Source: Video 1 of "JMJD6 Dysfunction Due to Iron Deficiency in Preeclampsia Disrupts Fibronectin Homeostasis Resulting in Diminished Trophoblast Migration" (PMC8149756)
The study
The authors isolate mesenchymal stromal cells (pMSCs) from human placentae of normal term and preeclamptic pregnancies, study how these cells process fibronectin, and test how the extracellular matrix they leave behind affects migration of a trophoblast cell line.

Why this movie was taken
It belongs to the scratch-wound assays. pMSCs were grown past confluence and removed by lysis, leaving their matrix. HTR-8/SVneo cells (human extravillous trophoblast line) were grown to confluence on it and scratched with a 200-µl pipette tip. Grey transmitted-light image, one panel, no fluorescent marker. The matrix is most likely from normal term control pMSCs, paired with a second movie on preeclamptic matrix; the file carries no label, so this is inferred from file order. One image every 15 min; the printed clock (h:min:s) runs from 0 to about 18.5 h. Scale bar 200 µm.

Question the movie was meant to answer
How do the trophoblast cells behave at and within the scratch over time on this matrix?

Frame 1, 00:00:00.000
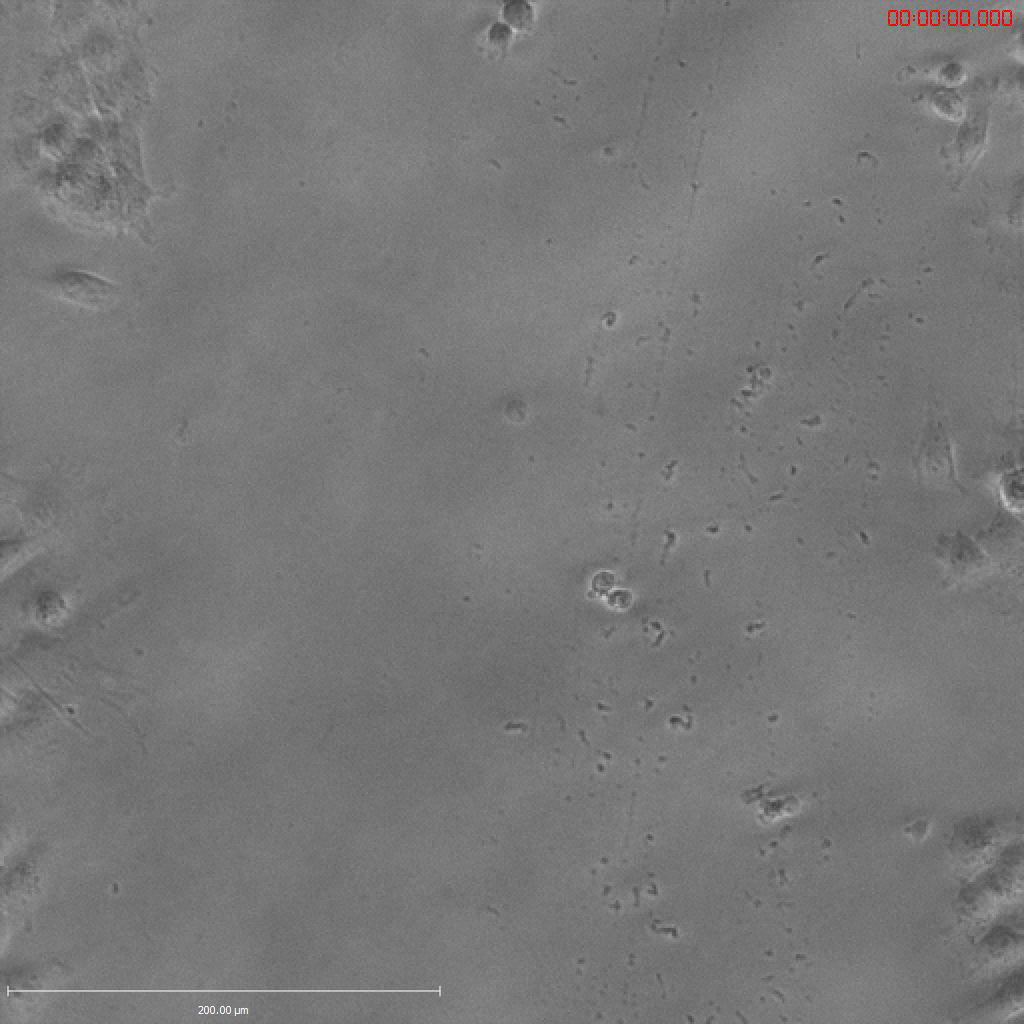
Extravillous trophoblasts leave the placental villi and invade the maternal decidua, where they help remodel the uterine arteries; in preeclampsia this invasion is often shallow. HTR-8/SVneo cells model that migratory lineage. Here they sit on matrix left by lysed placental stromal cells, probably from normal term pregnancies and expected to be rich in fibronectin. In other work, trophoblasts grip fibronectin through integrins such as α5β1 [PMC6376043], push out actin-driven lamellipodia and pull against the adhesions, so matrix composition can set how fast and how cohesively they move. The scratch removes neighbours on one side, freeing edge cells to protrude, and the assay asks how they use this matrix to enter the space.

At time zero the trophoblasts flank a denuded gap roughly 370-400 µm wide. The margins are ragged: one side has a clump with short spiky edges and a separate spindle cell, the other has spread, tapered cells, so some cells are still attached and polarised despite the injury. A few small round cells in the gap are probably detached or damaged, though some might re-attach. Scattered fragments and fine lines along the wound are probably torn cell or matrix remnants; the tip may have stripped matrix too, which unlabelled imaging cannot settle. No advance can be judged yet.

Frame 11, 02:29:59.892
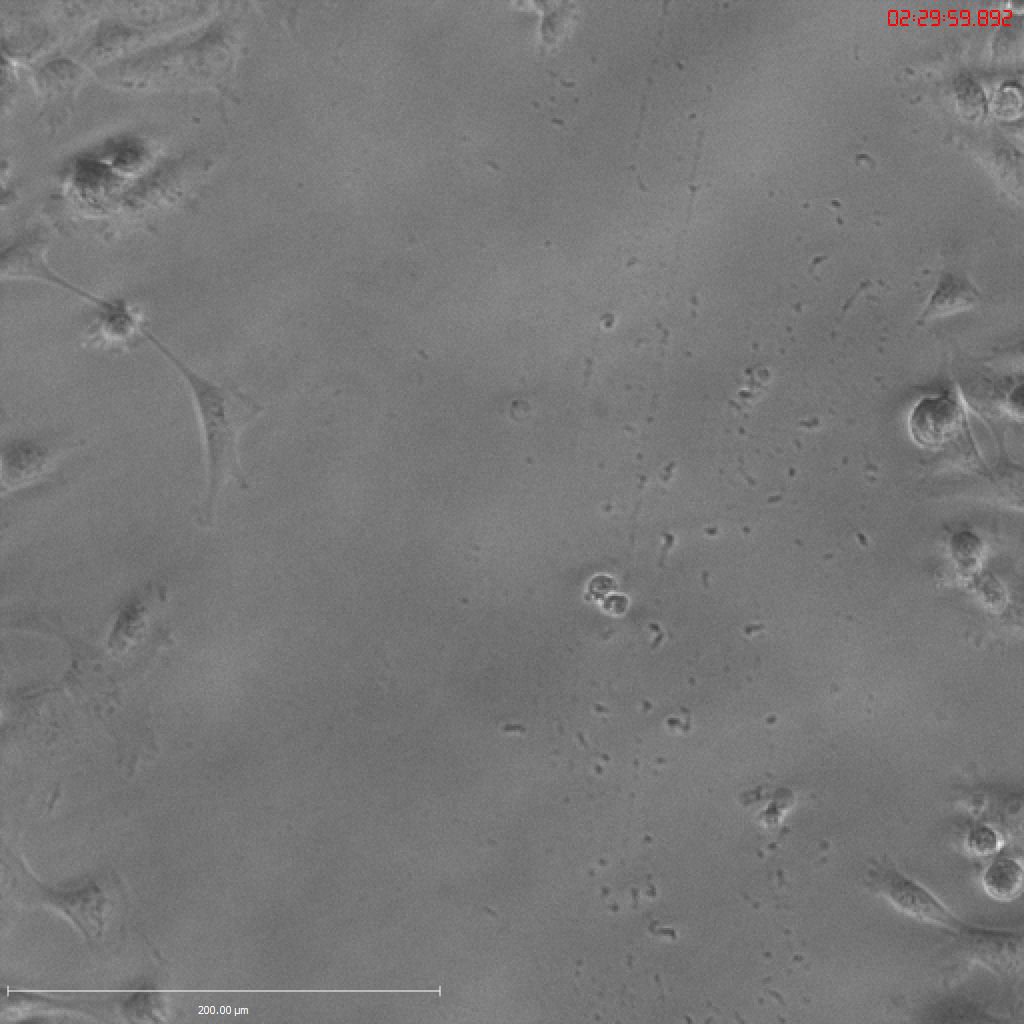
The edge trophoblasts have begun entering the wound, mostly by loosening and crawling singly rather than as a joined sheet. On the clump side, the compact group has partly opened into flatter, spread cells. The most advanced cell lies ahead of the margin with a broad, pointed front and a long, thin tail still linked to a ruffled, rounded neighbour. This shape suggests actin-driven protrusion at the front while rear adhesions release slowly. It advanced only about 15-20 µm over the last 45 minutes.

The earlier spindle cell rounded up within the first hour or so, and on the opposite margin several cells are also round or teardrop-shaped, one tethered by a stalk, with little net advance. Weak adhesion, recovery from injury or mitotic rounding could explain this; I see no clear division. Lower on that side, one elongated cell now points into the gap.

The round pair in mid-wound has neither spread nor moved, supporting the view that these cells are damaged. The centre remains uncolonised.

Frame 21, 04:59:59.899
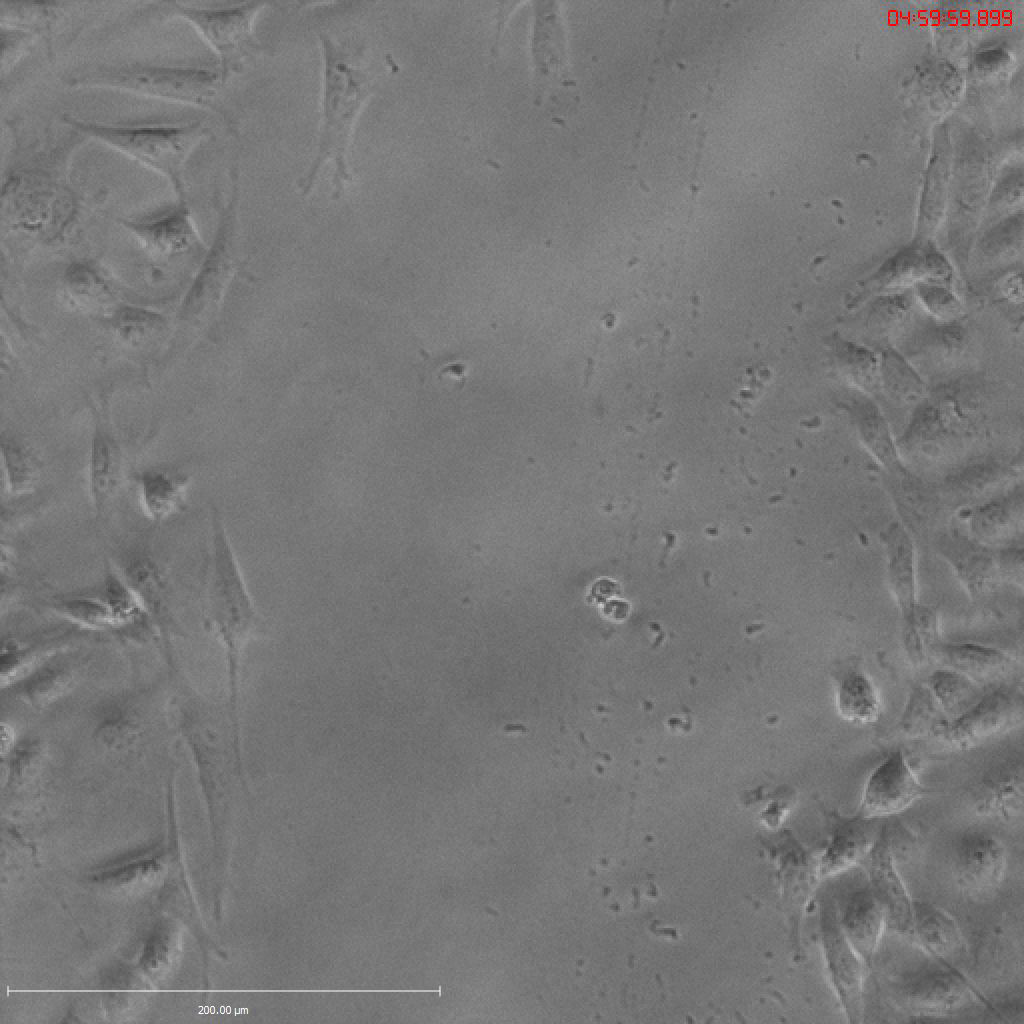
The trophoblasts on the lagging margin have recovered and now lead closure. Their round and teardrop cells re-spread between about 3 and 4 h, so the earlier rounding was mostly reversible. Cells arriving from behind have filled this edge into a nearly continuous, touching band that advanced roughly 25-50 µm, its lower part reaching the debris clump. The earlier picture of mostly single-cell crawling therefore fits only the opposite side. Pressure from followers and fresh integrin adhesions on the matrix probably both contribute.

Division has also begun there. One round edge cell becomes a pair at 3:00 and its daughters are spread by 3:30-3:45; another rounds by 4:15, cleaves by 4:45 and is already flattening at 5:00. Some of the rounding at this edge was therefore mitotic, not injury.

On the original clump side, cells keep moving but lose direction. What appears to be the same lead cell went well ahead until about 4:15, then turned back some 35 µm and now lies stretched along the wound with its neighbours. Low persistence is one explanation; fibres aligned by the scratch, or matrix stripped beyond that line, are others.

The gap is now about 250-295 µm, and its centre remains empty apart from the inert round pair and debris.

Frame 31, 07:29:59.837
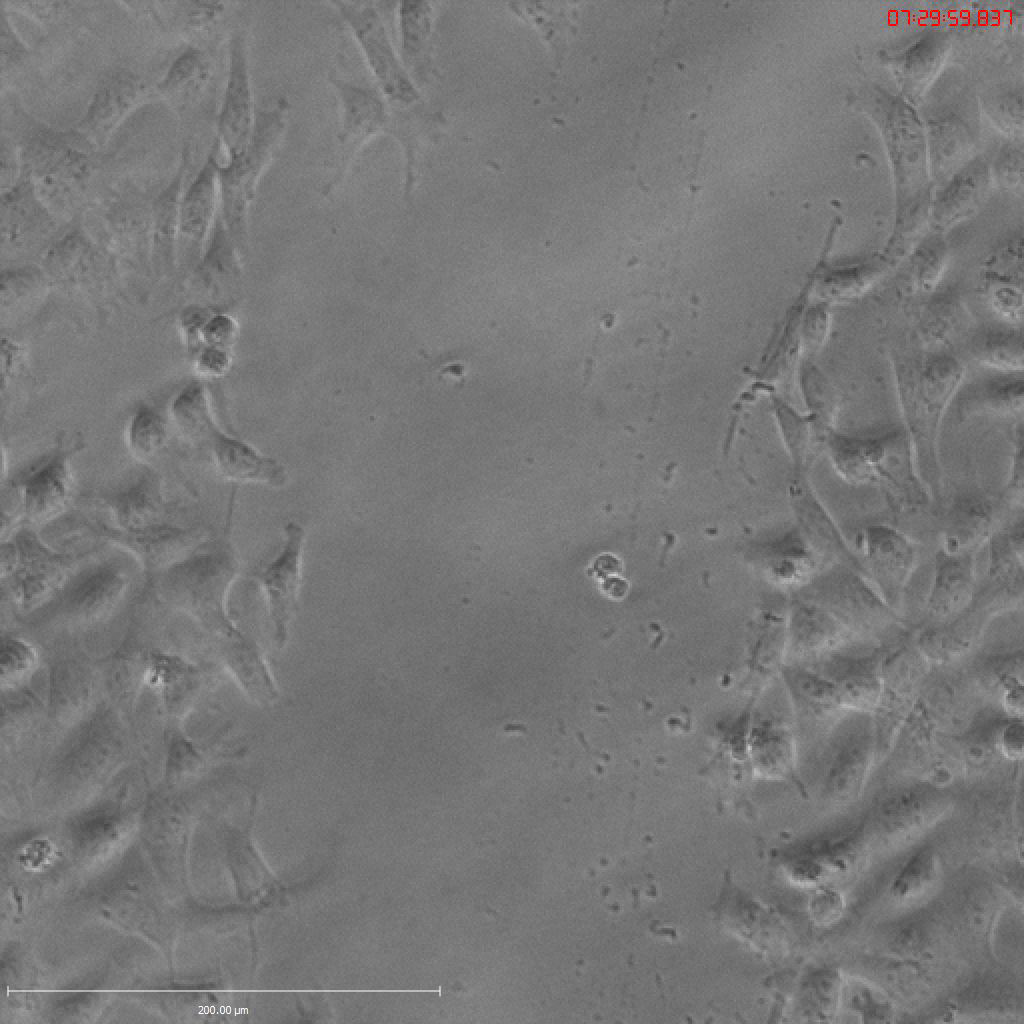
The trophoblasts are closing the wound from both sides while dividing, so the gap is now roughly 200-220 µm at mid-height. The continuous margin does most of the work, gaining about 40-50 µm while its cells stay in contact, as expected when edge protrusion is backed by arriving followers.

Several cells round up, become close pairs and then re-spread within about 30-60 minutes, the signature of mitosis. The teardrop cell of 5 h had become a round pair half an hour later, so it was probably entering division rather than detaching. Divisions occur at both edges and supply cells, though migration still accounts for the advance.

The looser margin has filled in but remains unsteady: its leader stretched well ahead on a long tail by 6:45, then withdrew about 35 µm within 15 minutes, suggesting contraction against weak front adhesions.

Advancing cells also gather or cover debris. Lower down they engulf the clump reached at 5 h in their front, and higher up one slender cell draws a separate, smaller patch of fragments along its length; uptake is possible but unproven.

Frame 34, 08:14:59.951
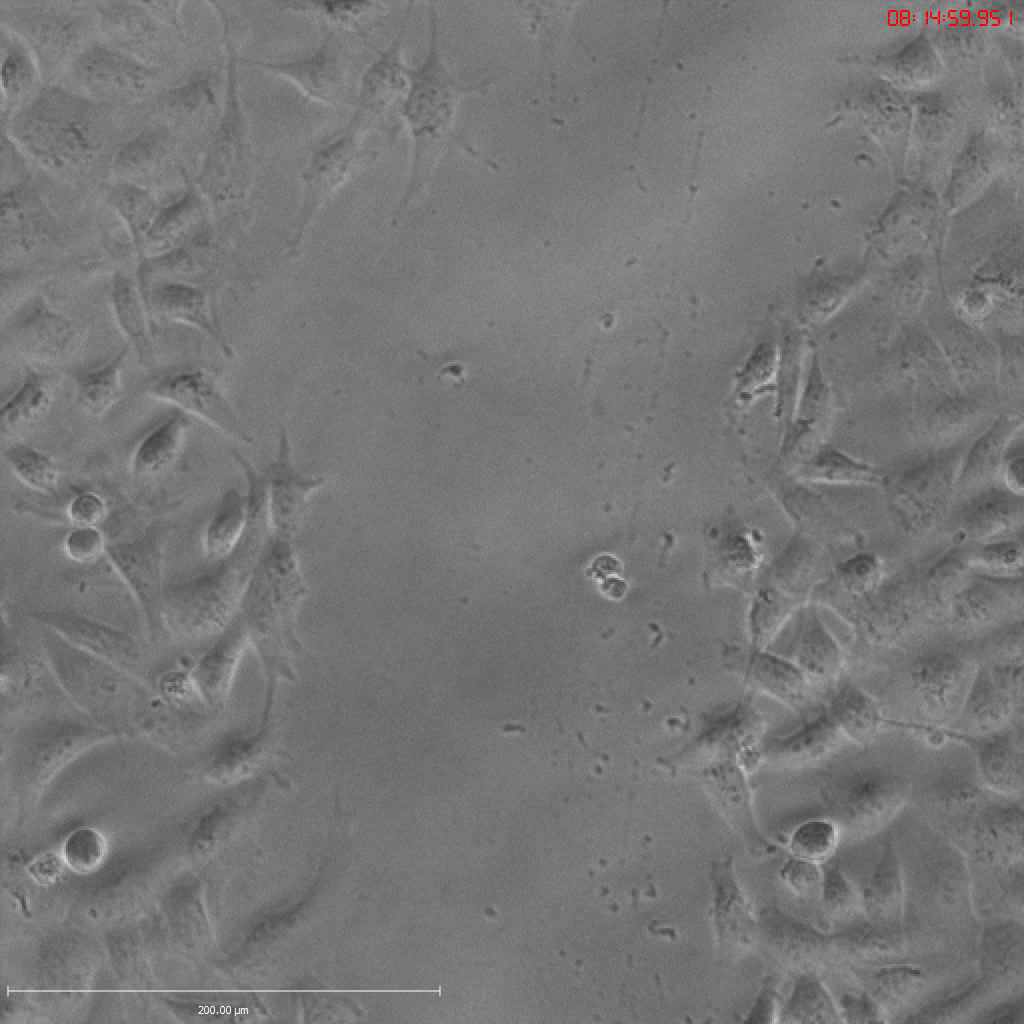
The trophoblasts keep narrowing the wound slowly while the loose margin becomes more cohesive. Its isolated edge cells have joined neighbours in a touching strip that lies along the wound, with almost no forward gain at mid-height. The contrast in cohesion between the two sides is therefore fading. Above it, a group of branched cells extends its front roughly 20 µm, showing that advance there is patchy.

On the opposite margin, two sections move forward about 15-20 µm, leaving the mid-height gap near 190 µm. Its debris-strung cell has shortened into a compact body that carries the fragments, probably pulled in by actomyosin contraction; uptake remains unproven.

Division continues behind both fronts. On the loose side, one cell rounds up by 7:45 and is a pair by 8:15, while rounded cells at 7:30 have re-spread. Another cell there and one on the opposite side are now round, probably entering mitosis. The pair in mid-wound remains inert.

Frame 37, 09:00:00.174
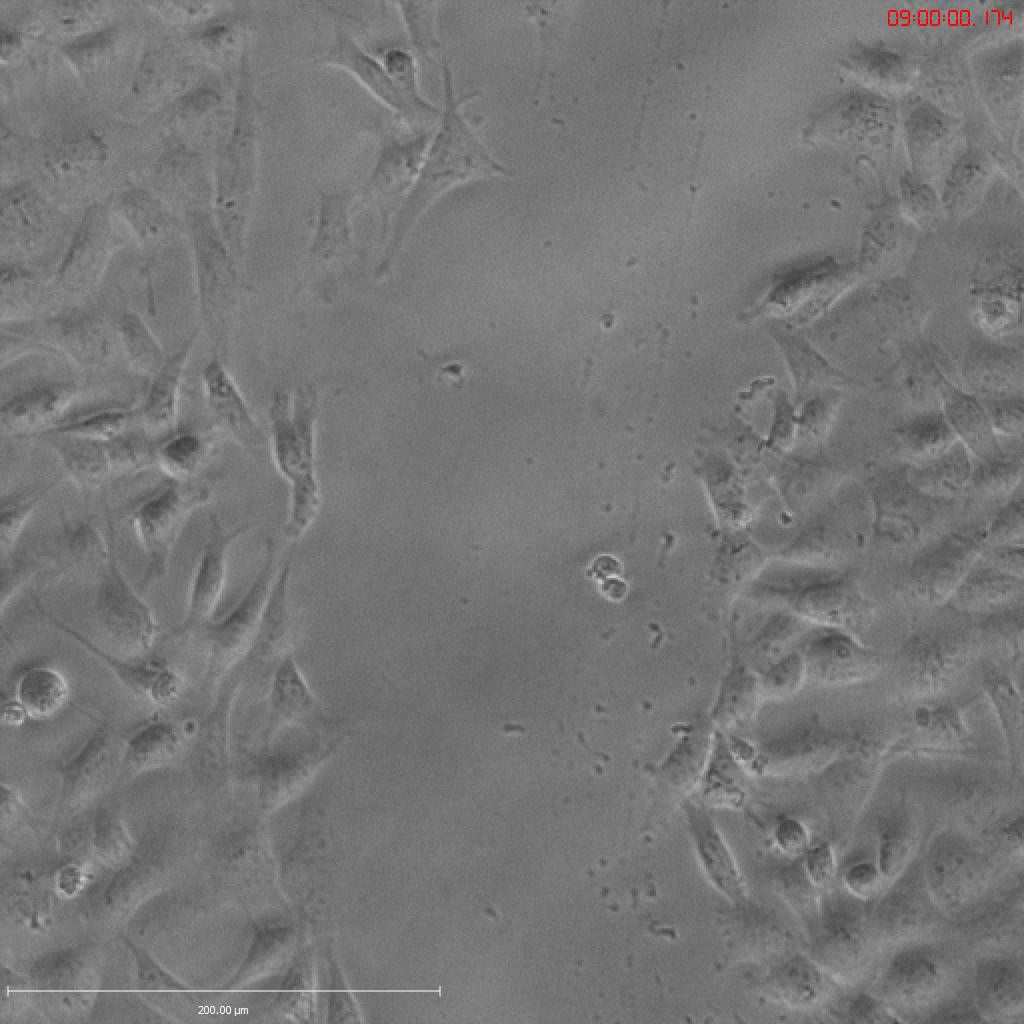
Division outpaces closure in this interval: the trophoblasts add cells behind both fronts while the mid-height gap stays near 180 µm. The two round cells flagged earlier were indeed in mitosis. Each has cleaved into a pair within 15-30 minutes, the one behind the denser margin with a lumpy, blebbing outline consistent with cytokinesis, and their daughters are now re-spreading. Another cell on the loose side has rounded up, probably next in line.

Forward gain on the loose side is patchy. Its lower front advances roughly 20-25 µm and the upper leader broadens into a triangular protrusion, but the touching strip has broken into narrow cells lying along the wound, so the cohesion noted earlier was temporary.

On the denser margin, edge cells mainly slide and reshuffle along the border. The compact debris-carrying cell appears to have moved off, leaving a chain of fragments on the substrate; if so, much of that debris was stuck to its surface rather than ingested.

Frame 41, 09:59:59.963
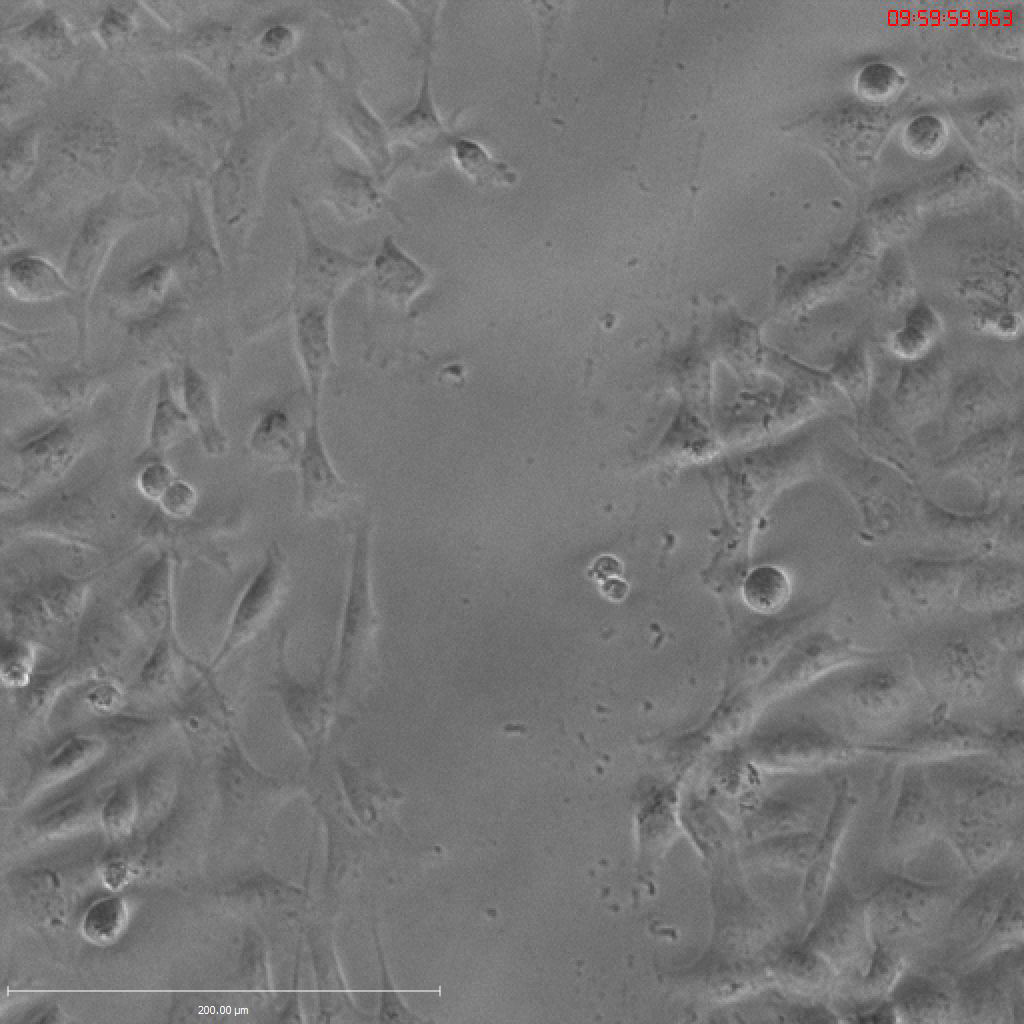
The trophoblasts resume closure while continuing to divide. The mid-height gap falls to about 140-170 µm, so the pause seen at 9 h was temporary. On the loose margin, one edge cell apparently jumps about 20 µm ahead between 9:15 and 9:30 as a compact oval, then re-spreads and stretches along the wound. Such bursts suggest rear release and contraction followed by renewed adhesion, and its final orientation again shows poor persistence. The triangular upper leader rolls back from its tip and slides away along the wound, while a neighbour from behind moves into its place and contracts into a compact body, so leadership changes hands without net gain.

On the denser margin, a tapered leader advances roughly 30 µm, still linked to cells behind it. Cells again surround the debris chain, so leaving it behind was only temporary.

Behind the loose front, a cell rounded since about 9:00-9:15 becomes a pair by 9:45, confirming mitosis. The large round cell flagged at 9 h divides less cleanly: it turns many-lobed at 9:30 and separates into two bodies by 9:45, probably a blebbing or irregular cytokinesis. The denser side holds another pair, and newly rounded cells on both sides are probable division candidates. One sits right at the denser margin, where rounding may locally interrupt traction.

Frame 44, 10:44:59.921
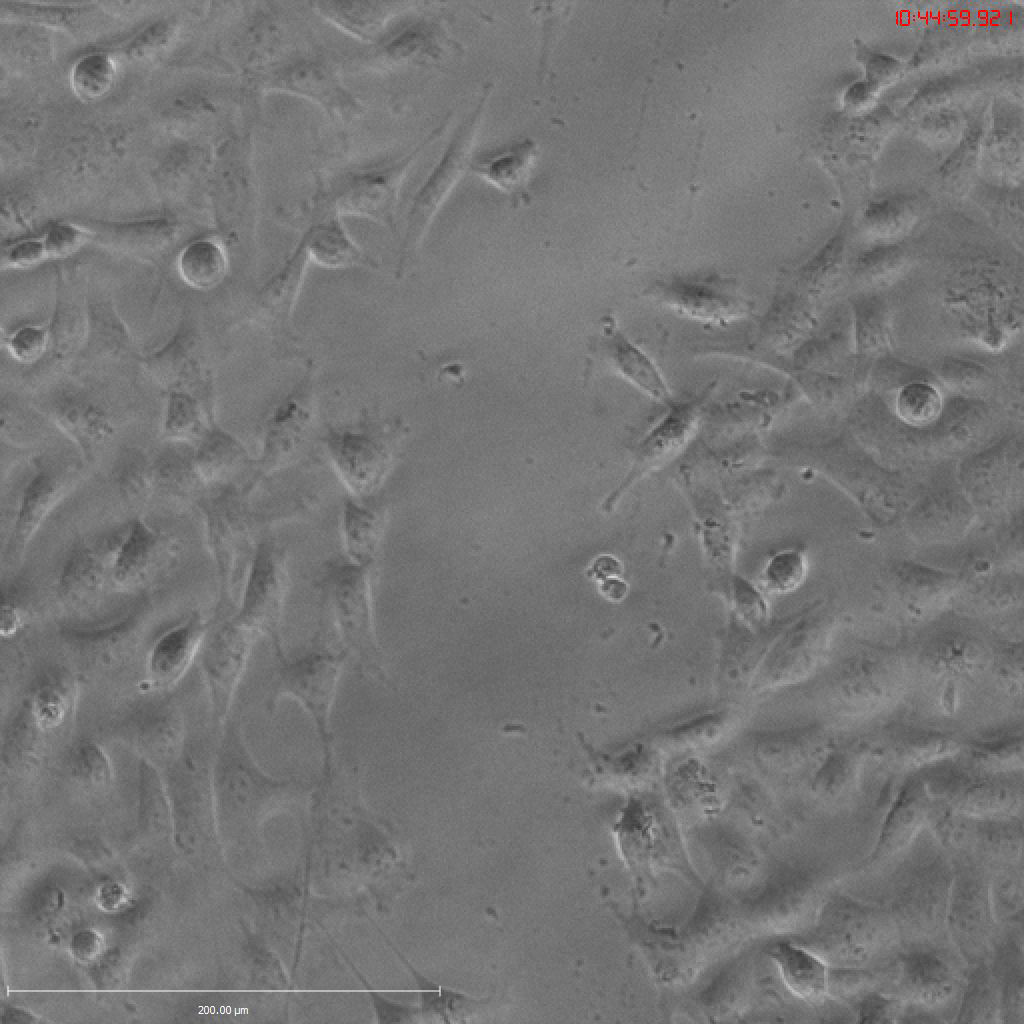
The trophoblasts narrow the wound faster now, mainly from the denser margin. Its lower fronts advance roughly 30-45 µm over the debris field, while higher up two spindle cells pull partly away from the band and reach into the gap. Followers probably still supply cells, but this edge is becoming less sheet-like. Between these advances, the round margin cell divides by 10:15 and its daughters begin to re-spread, with almost no local gain, consistent with mitosis briefly interrupting traction.

On the loose side, one edge cell apparently travels some 80 µm along the wound within 45 minutes and joins a neighbouring strip. This moves the front forward about 25 µm there but exposes the margin it left, so the problem is direction rather than motility. Mid-height gap is now about 100-160 µm.

Most other cells flagged as round at 10 h also divide within 30 minutes, and new round cells appear on both sides. Division therefore continues without stopping closure.

